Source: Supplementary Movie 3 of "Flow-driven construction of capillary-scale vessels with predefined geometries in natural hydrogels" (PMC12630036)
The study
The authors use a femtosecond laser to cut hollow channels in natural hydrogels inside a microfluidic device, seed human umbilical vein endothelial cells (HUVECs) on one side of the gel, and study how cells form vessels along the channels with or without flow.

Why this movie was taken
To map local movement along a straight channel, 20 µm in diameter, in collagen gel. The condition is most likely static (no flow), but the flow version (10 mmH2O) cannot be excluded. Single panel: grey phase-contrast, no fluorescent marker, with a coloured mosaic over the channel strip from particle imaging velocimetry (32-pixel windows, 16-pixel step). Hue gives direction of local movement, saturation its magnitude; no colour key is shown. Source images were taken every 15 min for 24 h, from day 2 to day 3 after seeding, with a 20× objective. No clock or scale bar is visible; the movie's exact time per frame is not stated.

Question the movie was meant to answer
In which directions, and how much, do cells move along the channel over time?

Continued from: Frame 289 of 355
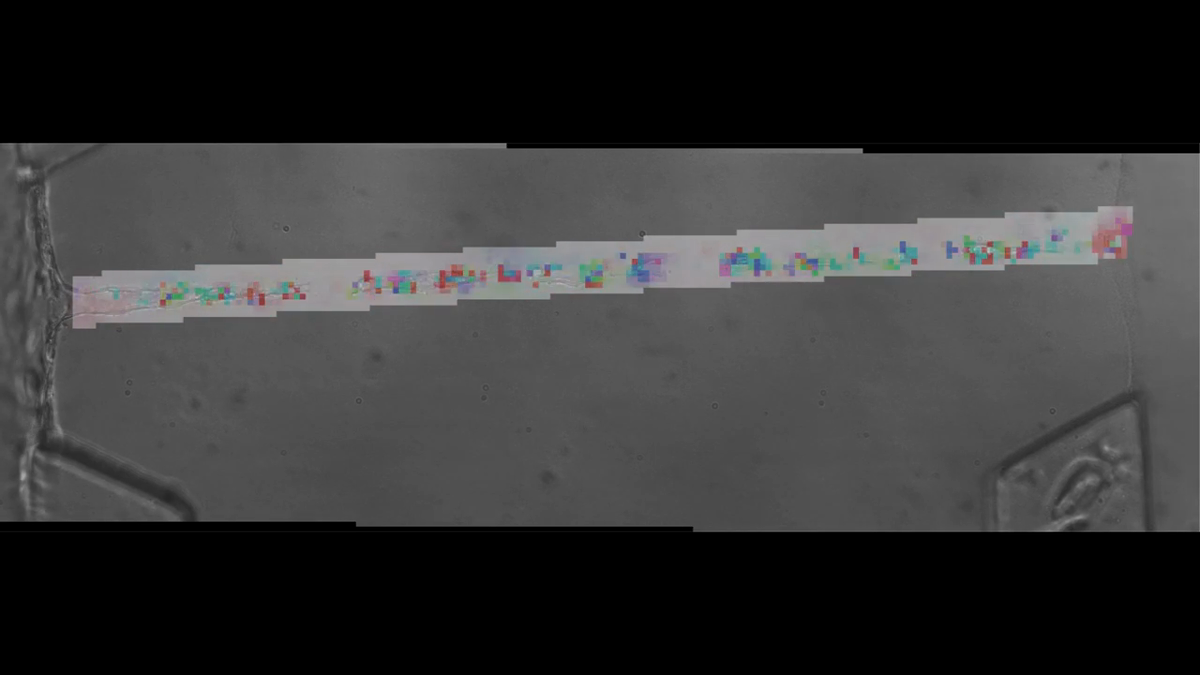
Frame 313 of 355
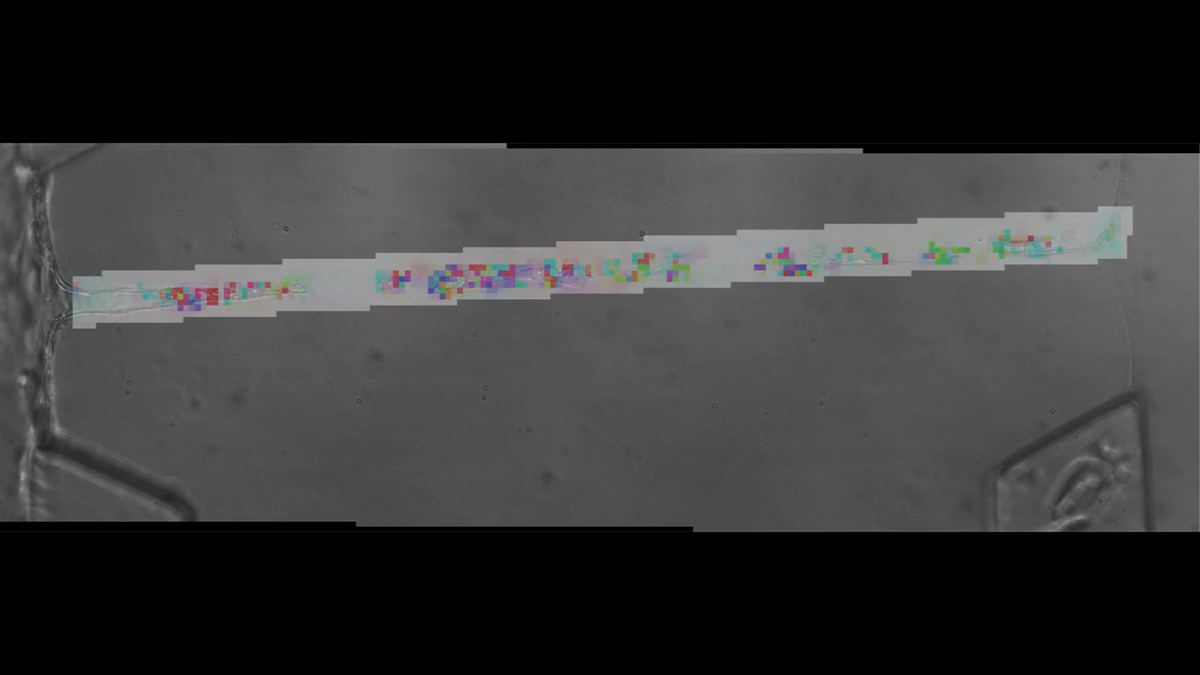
The leading cell makes contact with the gel edge at the far opening and pulls it inward. About midway through the interval its fine processes reach the edge at about 97-98% of the channel, too thin for the mapped front, which ends at 93-94%. A particle on the edge is drawn toward the leader by nearly 2% of the channel length, while marks in the gel nearby stay put. Stage drift cannot do this; adhesion and actomyosin pulling on collagen probably do. The displacement at the edge then reverses as the gel partly relaxes, and fine lines appear in the gel edge beside the opening, probably folds or stretched fibres. The leader's body front follows from about 88% to 91%. No cell body has emerged.

Behind it, a follower advances steadily, its rear going from about 61-62% to 65%. The cells just ahead of it appear as fine axial processes, probably stretched under tension. Another follower's front spreads to about 57-58%, so the relay continues and that gap shifts tipward without closing.

Farther back the strand breaks up more. The bare stretch beyond the parent-side cells persists, with their tip held near 22%, and a small piece ahead of it loses its visible link to the next group. The bright, rounded cell at mid-strand remains.

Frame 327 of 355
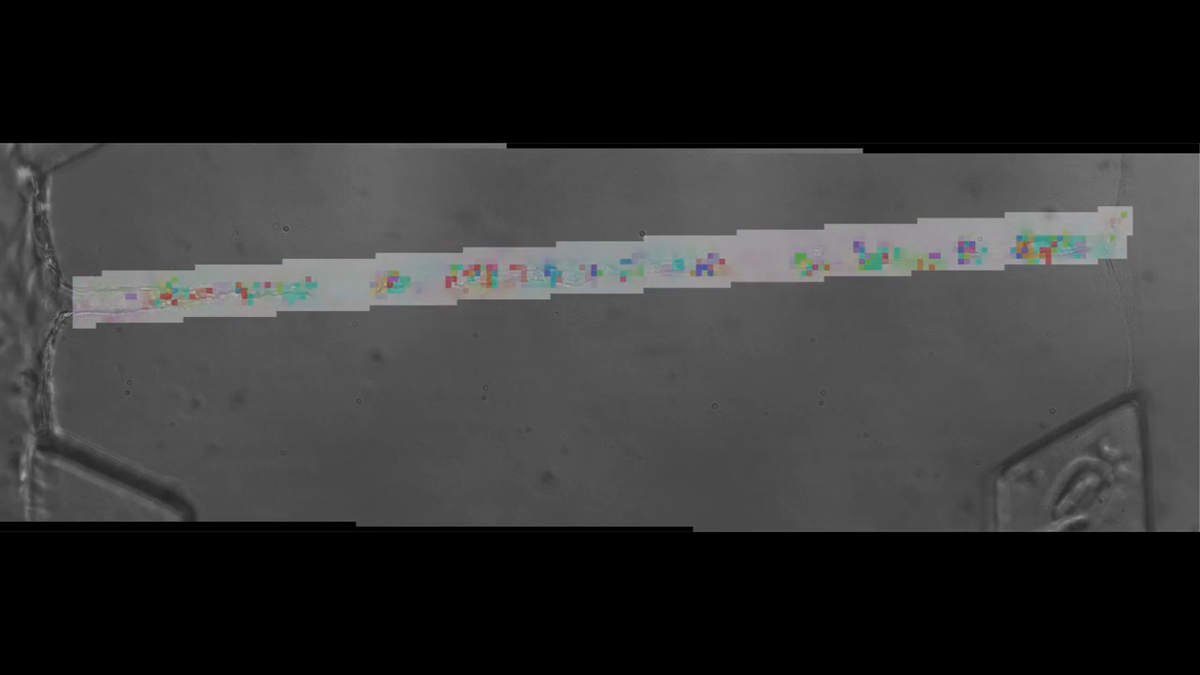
The leading cell pulls its body toward the edge its processes already hold, with followers keeping pace. Its thin processes stay in contact with the gel edge, and the mapped front moves from about 93% to 96% of the channel as thicker parts of the cell follow. The nearer follower's rear goes from about 64% to 68%, and the next follower's front from 58% to 62%. The gap between them therefore travels with the cells at nearly constant width, which suggests matched speeds more than catching up. Tension through collagen or an unseen thread could couple the groups, though similar independent migration along the same walls would look alike.

At mid-strand, a granular cell body shows coherent, probably forward displacement, while cells just behind it move the opposite way. Both signals fade within a step or so while nearby outlines barely shift, so this is probably brief stretching or sliding between neighbours.

Displacement at the far edge is now weak and mostly outward, as expected if the gel drawn in earlier is partly relaxing; the fine lines beside the opening remain. No cell body has visibly emerged. The parent-side cells still end near 23%, with a bare stretch ahead of them.

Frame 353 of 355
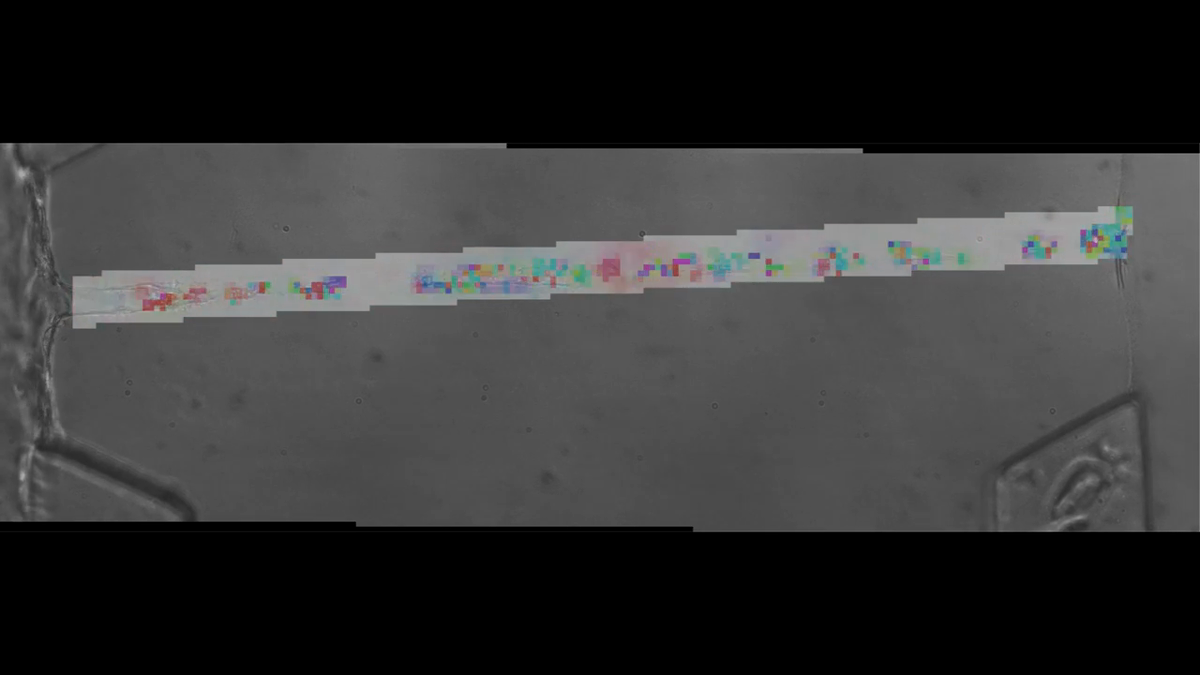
The leading cell's body reaches the far opening in a sustained push, so cells now occupy positions along the whole channel, but as separate pieces rather than one strand. Coherent, forward-type displacement fills the last stretch by about three-quarters of the way through this interval and persists to the end of the mapped strip. The rear of the leader's motion also moves from about 89% to 95% of the channel, so the body advances as well as its protrusions.

The next follower shifts by a similar distance at nearly constant spacing, trailing fine axial processes, which is compatible with coupling but does not prove it. At mid-strand, advancing cells break up a quiet gap. Nearer the parent layer a bare stretch persists: the parent-side cells creep from about 23% to 26%, while the rear of the next group moves on to about 32%. A broad rearward-type patch appears near mid-strand only at the end; it includes a round body that had been stationary, so the gel there is probably being pulled or is recoiling.

Fine lines on the gel edge beside the opening darken and shift slightly outward. Tip displacement stays forward-type even when the channel mouth reverses, so drift alone cannot explain it. Processes spreading onto the edge, or collagen deforming under the leader, could. Full emergence is not visible.

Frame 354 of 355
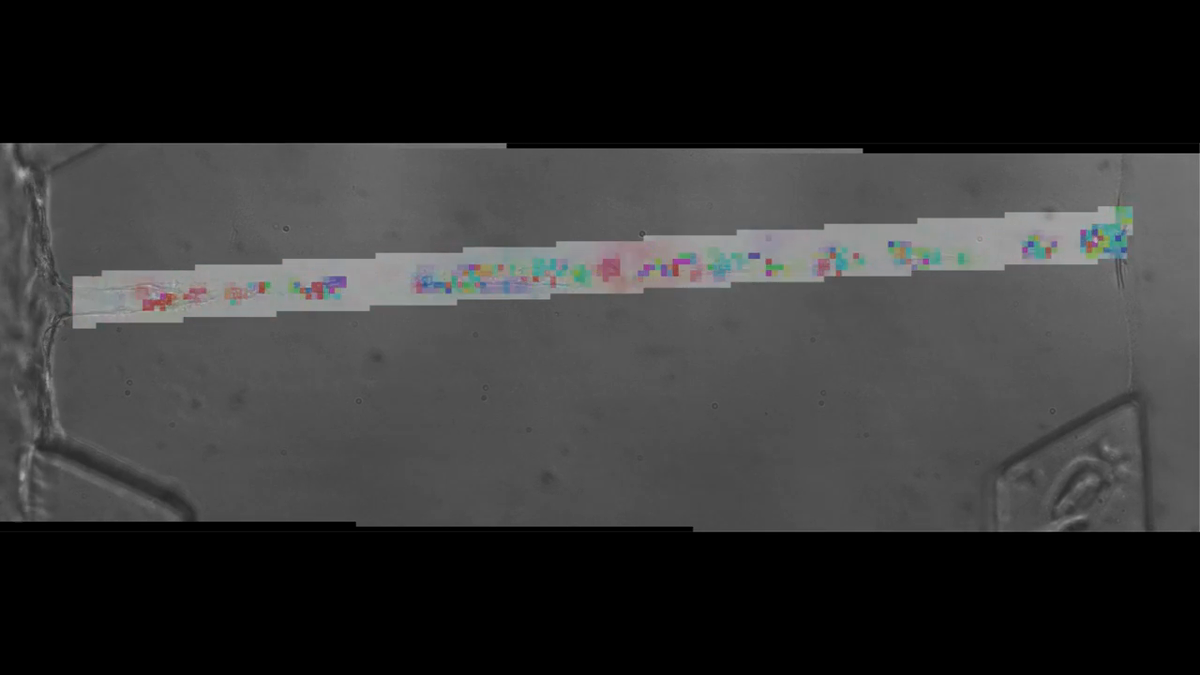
The endothelial cells show no new movement here: cell outlines and the velocity pattern are the same in both frames. The movie is repeating a single 15-minute measurement, so this is not evidence that migration has stopped. For the same reason, the unchanged rearward-type patch near mid-strand does not confirm gel recoil.

At the end, cell-associated motion reaches the far opening but is split into clusters, including a bare stretch at about 26-32% that separates the parent-side cells from those ahead. Over the whole movie, one cell overtakes the first leaders, pauses to round up and probably divide, and then the tip is carried from mid-channel to the far edge by reaching and body advance. Followers move in relay rather than as one stream. Visible links were lost behind the leading group and beyond the parent-side cells, so at least some quiet stretches are probably real breaks, though very thin threads could escape phase contrast. Intact junctions, a lumen and full emergence from the channel all remain unproven.

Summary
Endothelial cells use the cut channel as a track through collagen. The movie holds 95 measurements 15 minutes apart. The motion front moves from about 50% of the channel at the start to 59% by 9 h, 73% by 12 h, 87% by 16.5 h and 94% by 19 h. The same channel filmed without the mosaic shows what lies beneath. A granular follower overtakes the first leaders within about 4 h. It rounds up at 7 h, apparently cleaves near 8.75 h and re-spreads. Its body then advances steadily at about 3-5% of the channel per hour to 17.75 h and more slowly afterwards. Fine processes touch the far gel edge at about 20 h and the body reaches it by about 23.5 h. Followers move in relay, and the compact strand breaks into separate pieces.

Protrusion, integrin adhesion and actomyosin contraction probably power the advance, as known from other endothelial work. Gel ahead of the leader is pulled in, recoils when the leader rounds, and at the far edge is pulled in again, while distant marks stay still. The early uniform displacement of the empty half is drift. Junctions, a lumen and full emergence from the channel are not shown.

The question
Largely answered for direction, partly for amount. Matching the mosaic to visible displacement shows which hue means tipward and which rearward. Of the strongly moving windows, about half point tipward, a quarter rearward and a quarter sideways. The tipward share falls from about 73% in the first 3 h to 40-50% after 9 h, partly because fast motion across 15-minute gaps gives unreliable vectors. Net advance is about half the channel length in a day. Frames 1, 92, 140, 185, 267 and 353 show it, and body displacement confirms that cells, not just protrusions, migrate. Thin processes often go undetected, so the motion front lags the true tip. Without a scale, speeds in micrometres cannot be read. This movie alone cannot test flow; in another recording of the same study the strand stays better filled as it crosses, but the condition of each file is inferred.

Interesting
1. The leaders continue after losing visible contact with the strand (near frame 237), and the trailing group later parts from the parent-side cells (near frame 286). In aortic-explant sprouts, continued advance needed a constant supply of cells (PMC6594931), so a cut channel may relax that need. The breaks are fairly sure, but very thin threads are not excluded. Image VE-cadherin and membrane markers live, and cut the strand by laser to test whether leaders care.

2. The leader rounds and probably divides (frames 103-140), and the gel recoils on both sides. The recoil is well supported; mitosis is likely from the furrow but unlabelled. A cell near 17% may do the same around frame 178. Combine embedded beads for traction with a chromosome marker, and compare with cells blocked from entering mitosis.

3. The leader deforms the far gel edge (frames 260-313), moving an edge particle by nearly 2% of the channel length before partial relaxation. Confidence in deformation is high; the molecules are inferred. Inhibit myosin or integrins as the tip approaches the edge, sampling every 1-2 minutes.

